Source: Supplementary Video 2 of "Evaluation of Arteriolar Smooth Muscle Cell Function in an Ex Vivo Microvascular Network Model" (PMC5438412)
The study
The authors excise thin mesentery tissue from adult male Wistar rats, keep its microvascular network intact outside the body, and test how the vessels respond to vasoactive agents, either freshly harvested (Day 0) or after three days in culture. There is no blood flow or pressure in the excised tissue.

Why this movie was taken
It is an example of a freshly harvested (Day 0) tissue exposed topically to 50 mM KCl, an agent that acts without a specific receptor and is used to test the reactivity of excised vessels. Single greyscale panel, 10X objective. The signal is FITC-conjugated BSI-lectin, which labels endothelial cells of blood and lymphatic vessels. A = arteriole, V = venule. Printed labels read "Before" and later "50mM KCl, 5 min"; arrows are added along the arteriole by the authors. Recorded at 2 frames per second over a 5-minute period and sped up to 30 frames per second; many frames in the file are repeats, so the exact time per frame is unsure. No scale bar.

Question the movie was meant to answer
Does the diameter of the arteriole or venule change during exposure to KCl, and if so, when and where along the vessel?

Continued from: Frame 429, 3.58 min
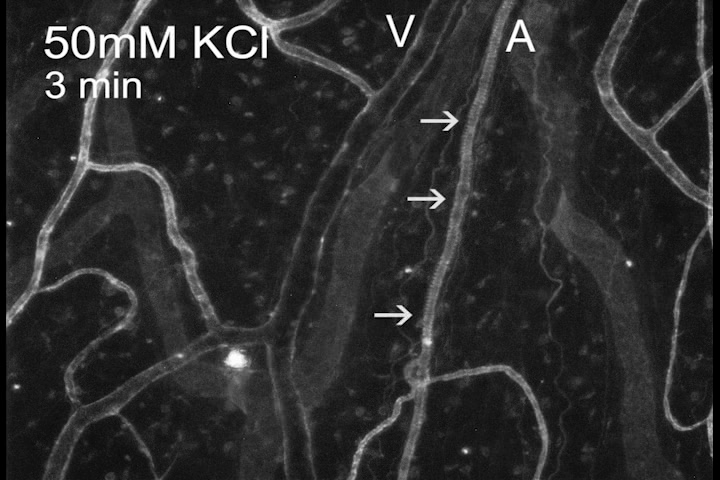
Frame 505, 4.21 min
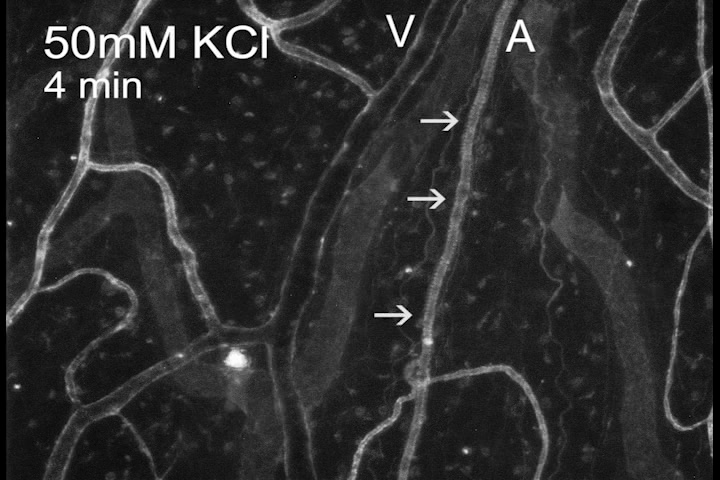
The arteriole's slow contraction continues under the "4 min" label but is nearing its end. The tube around and just below the middle arrow closes to about 40% below its starting width, while the part above it, the stretch toward the lowest arrow and the part below the side branch barely move. The venular limb is steady at about a quarter below its start, and the lymphatics and capillaries keep their calibres, branch points and local swellings.

This long, smooth approach bears on the fine, probably neural fibres. If KCl made them release transmitter, a burst would be expected to fade as vesicle stores ran down, letting arteriolar calibre recover. No recovery appears, so any neural contribution was small or masked by direct depolarization of the muscle. Segments that shortened minutes ago now hold without visible fade; slowly cycling, "latch-like" cross-bridges, known from other smooth muscle, could maintain them at little ATP cost, and the lack of pressure makes that hold easier.

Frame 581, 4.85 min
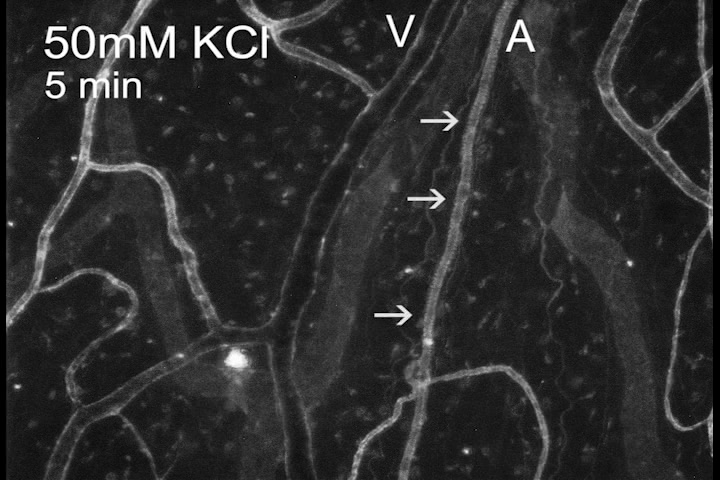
The arteriole reaches the end of its slow contraction under the "5 min" label. The tube around the middle arrow narrows a last few percent, to about 44% below its starting width, and the rest is nearly still. The bulge that stood out at one minute has almost gone, and the arrowed stretch is again fairly even, at roughly half to two-thirds of its original width. Its transverse bands look a little softer, but this is not muscle relaxing, because the walls have not moved apart. The lymphatics and capillaries keep their calibres.

The venule also ends this interval narrower than before KCl, by about a fifth midway along and a quarter in the limb below the branch point, with no further change now.

Arteriolar segments that contracted within seconds and those that took minutes have reached nearly the same calibre, so they differed mainly in speed. Washing out KCl, or blocking L-type calcium channels, would test the mechanism: held muscle should lose force, although an unpressurized tube might reopen only partly.

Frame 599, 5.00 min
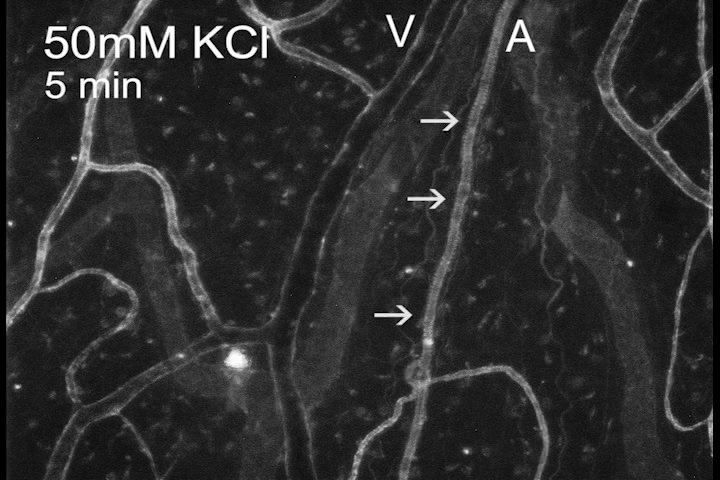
The arteriole is essentially at its final, contracted calibre in these last moments under the "5 min" label. Its width is fairly even along the arrowed stretch, about half of the starting value in the upper part and a little over 60% near the lowest arrow, and no relaxation or pulsing appears. The venule remains moderately narrowed, while the lymphatics and the capillary loop beside the venular branch hold their calibre, so the movie ends with no late pericyte pinch.

The lectin-labelled endothelium remains continuous in all these vessels, with no gaps or detaching cells, so five labelled minutes in high potassium caused no gross damage to the lining. Lectin binding does not report whether cells are alive, but progressive, segment-by-segment narrowing shows that the freshly excised muscle could still contract. Whether it is still generating force or is merely unopposed is not shown. A dilator applied next would help, ideally one that does not rely on opening potassium channels, such as a nitric oxide donor, though an unpressurized tube might reopen little.

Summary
Arteriolar smooth muscle narrows the lumen by shortening around it, and high potassium is known to trigger this directly by depolarizing the muscle and opening voltage-gated calcium channels. Before KCl (0.00 to about 0.09 min) the arteriole is sharp, open and smoothly tapering. The tissue then blurs around the KCl addition. When the walls are sharp again (0.25 min), the stretch between the middle and lowest arrows is already about a third narrower, while capillaries are within about a tenth of their starting width. A slower phase follows: the parts above, around and below the middle arrow keep narrowing to the end of the movie, with the middle-arrow part lagging most. By 5.00 min the arteriole is fairly even again, at about half its starting width upstream and just over 60% near the lowest arrow. The spacing of the transverse bands in the first-contracted stretch stays the same, which fits muscle shortening around the tube rather than along it. The venule narrows too, less and later. Lymphatics do not narrow, and capillaries show no general narrowing.

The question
Yes, both vessels change diameter. The arteriole narrows by about 36–50% along the arrowed stretch: within seconds of the KCl label between the middle and lowest arrows, over about a minute below the side branch, and over several minutes around the middle arrow and above it. The onset falls within the blur around the change of solution, and slimming may begin just before the label changes, so its exact time cannot be read. The venule narrows mostly between 0.35 and 1.0 min, by about 30% midway along, where it later partly reopens to about 20% below its start; the limb below the branch point narrows steadily to about 25%, and the upper part by only about 6–10%. The movie has no untreated control, and without a scale bar only relative widths are available. In the authors' companion endothelin-1 movie the arteriole and venule also narrow by eye.

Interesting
1. Arteriolar segments differ in speed more than in final calibre. One stretch contracts within seconds, its neighbour takes minutes, and they end nearly equal. Muscle coverage, excitability or wall stiffness may vary along the tube. I am confident of the pattern, not of the cause. Calcium imaging during KCl, followed by staining for smooth muscle actin, would test it.

2. The venule's strongest constriction partly fades while the arteriole keeps tightening in the same bath. Venular muscle may lose calcium entry or sensitization sooner, or have less muscle to hold the wall. I am moderately confident of the change. Calcium imaging of both vessels, with and without a Rho-kinase inhibitor, would separate these.

3. The granular cell beside the venular branch loses its granular texture between 0.25 and 0.27 min and never regains it, even in sharp focus; its bright area then roughly doubles by 5.00 min. It could be a mast cell or macrophage changing shape or releasing contents, but a tissue jolt at that moment and signal saturation leave displacement possible. Confidence is low. Mast-cell staining, a degranulation reporter and a sodium-matched control solution would test it.

